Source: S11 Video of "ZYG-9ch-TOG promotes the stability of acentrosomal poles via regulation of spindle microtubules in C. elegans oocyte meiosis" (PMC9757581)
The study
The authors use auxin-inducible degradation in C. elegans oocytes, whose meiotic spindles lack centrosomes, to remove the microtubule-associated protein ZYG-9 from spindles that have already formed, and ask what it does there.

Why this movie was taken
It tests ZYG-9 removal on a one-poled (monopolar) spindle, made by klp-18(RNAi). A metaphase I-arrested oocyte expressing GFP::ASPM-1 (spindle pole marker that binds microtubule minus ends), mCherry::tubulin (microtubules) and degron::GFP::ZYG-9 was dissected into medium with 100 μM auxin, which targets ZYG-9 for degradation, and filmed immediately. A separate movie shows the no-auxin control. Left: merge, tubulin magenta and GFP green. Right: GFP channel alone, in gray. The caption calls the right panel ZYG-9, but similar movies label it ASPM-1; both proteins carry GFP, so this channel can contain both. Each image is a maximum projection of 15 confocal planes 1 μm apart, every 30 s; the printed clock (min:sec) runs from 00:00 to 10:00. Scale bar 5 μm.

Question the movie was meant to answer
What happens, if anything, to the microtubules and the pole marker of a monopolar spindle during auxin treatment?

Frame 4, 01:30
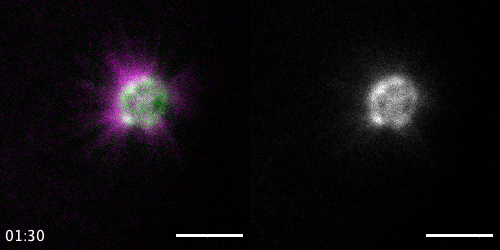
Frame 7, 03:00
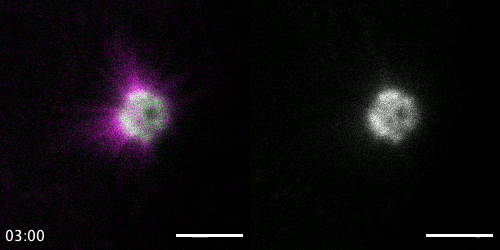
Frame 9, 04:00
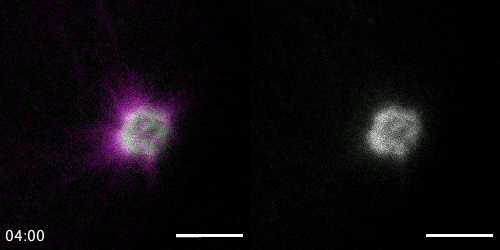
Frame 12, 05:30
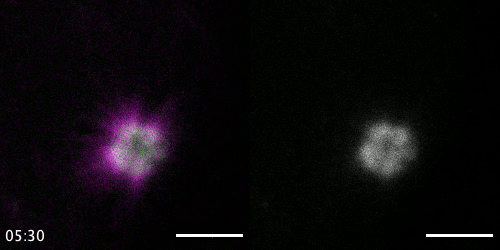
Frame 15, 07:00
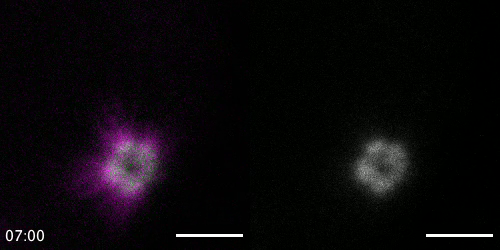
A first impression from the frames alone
One low region seems to cross the pole and changes form: spot, broad ring centre, spot again. Seen: a region low in both pole proteins and tubulin is a compact spot near the sparse flank (frames 5-7). It becomes a broad shallow centre (frames 9-13), a deep ring centre (14-15), and a compact spot near the other flank (20-21). A maximum projection only shows a dip if signal is weak through the whole imaged depth, or if the far wall is dimmed by depth, so this is hard to explain with a closed, evenly bright shell. Inference: the monopole may be a cup or torus of minus ends whose opening rolls through view, or something may exclude microtubules inside the pole. It may also be successive different holes, meaning the minus-end cluster is fluid and remodels without breaking.

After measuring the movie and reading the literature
A shifting gap inside a one-poled egg spindle
In one worm egg cell whose spindle has a single pole, a gap about one micrometre wide, low in both the GFP pole signal and microtubules, shifts inside the pole over minutes, but the movie cannot show whether it is one opening turning or a cluster that keeps remodelling.

Without kinesin-12, the worm oocyte gathers its microtubule minus ends into one pole. The movie cannot show that pole in three dimensions, has no DNA marker, and is a projection, so the cause of what follows is untested.

What is seen: from frame 6 the pole, about 4 um across, contains an enclosed region low in GFP in 15 of 16 frames. Tubulin dips at nearly the same place, within 0.31 um in 13 of 15 shared frames. The dip is 10-46% below its weakest wall and about 0.8-1.3 um wide. Agreement of two channels and persistence make it real; my noise multiples are not reliable.

The story of one region crossing the pole is only partly right. A different dip lies on the left in frames 3-4. The dip stays about 0.7 um right of centre in frames 6-10, is lost or ambiguous in 11-13, central in 14-15, jumps back right in 16, and then moves to the upper left by 21. Only this last crossing is clear. Width changes little.

A rigid cup rolling through view should carry its surroundings along. The sparse flank stays lower right in all 21 frames, and other patches moved against the dip in 4 of the 5 frame pairs where it moved most. Some turning is plausible, but rotation fits are weak. The argument that a closed shell cannot dip is wrong for a central dip: simulated even shells give 5-61%. Off-centre dips need an uneven wall, yet a clean tunnel would be much darker than observed. The best reading is a porous cluster that turns somewhat and remodels, as fits microtubule turnover in seconds. A chromosome in the pole is not excluded; some DNA overlies the pole in fixed monopoles.

Among three other monopoles, one, auxin movie S8, has a persistent gap late on (14 of 14 frames); none shows a crossing. The same detector also fires in 21 of 29 frames of no-auxin S9, but those dips jump about three times farther per step; S10 has few. View angles differ, and a no-auxin fixed monopole shows a ring, so nothing ties the gap to ZYG-9 loss.

The source paper prints these rings and spots in Fig 6A, B and E without comment, and its model, Fig 8B, draws the pole as filled. The nearest described structure is the open channel through anaphase poles. Unprojected stacks with a DNA marker would decide.

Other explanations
1. One opening of a rigid cup or torus rolling through view: about 15%. For: bright left crescent (f1-3), then right dip, then ring; smooth f16-21 track. Against: fixed sparse flank, reversal f15-16, non-following patches, no dip f11.
2. Projection of an even closed shell as the whole story: about 10%. Simulated shells with 0.8-1.2 um walls, imaged at 1 um steps, give central dips of 5-61% depending on wall, axial blur and plane phase, so the first reader's argument against a closed shell fails for central dips (f14-15). At 0.7 um off centre the same shells give no enclosed dip (-0.12 to 0.02); f6-8 and f19-21 have 0.15-0.46. A full tunnel would give about 1.0 in the model, so the observed depths also argue against a clean through-hole.
3. A chromosome or other body excluding microtubules: about 15%. For: both channels drop together; some DNA overlies the pole in fixed monopoles. Against: the model figure and earlier work place metaphase chromosomes outside the pole. Not tested.
4. Noise or saturation alone: about 5%. Two separately recorded channels agree and the dip persists; noise multiples themselves are unreliable.
5. Specific to ZYG-9 loss: not supported. Two of 2 auxin movies have a persistent gap and 0 of 2 no-auxin movies have as clear a one, but view angles differ and a no-auxin fixed monopole shows an ASPM-1 ring.

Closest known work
Nearest: PMC4481507, Muscat 2015 (opened in passages): 'open channels' of low microtubule density from pole to pole, one per separating chromosome pair, in fixed anaphase bipolar spindles. Same: low-microtubule gaps through an acentrosomal pole. Left as new here: a gap in a live metaphase-arrested MONOPOLE, low in pole marker too, that shifts over minutes.
PMC9757581 (source, opened): prints the gap (Fig 6A,B,E) but does not describe it.
PMC8225387 (opened in passages): seconds-scale turnover; supports remodelling.
PMC8963883, PMC11398696, PMC13455592: opened in passages; describe monopoles as focused or high-density centres; no hollow found.
PMC7571700, PMC7328010: opened in passages; nothing on hollow poles found.
PMC5063619 Wolff 2016 could not be opened.

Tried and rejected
Rotation fit of a textured sphere: inconclusive (adjacent mean 0.84, unrelated pairs 0.72). Masked patch flow: mostly against a rigid roll, with wide scatter. First-pass deepest point fell on pole edges in several frames, so it was replaced by enclosed minima. Checkerboard noise estimate: unreliable. Shell models: explain central, not off-centre dips; near-face-hole results depended on plane phase and were not used. Dip detection alone does not discriminate: it fires in 21 of 29 S9 frames. Literature searches found no described hollow monopole.

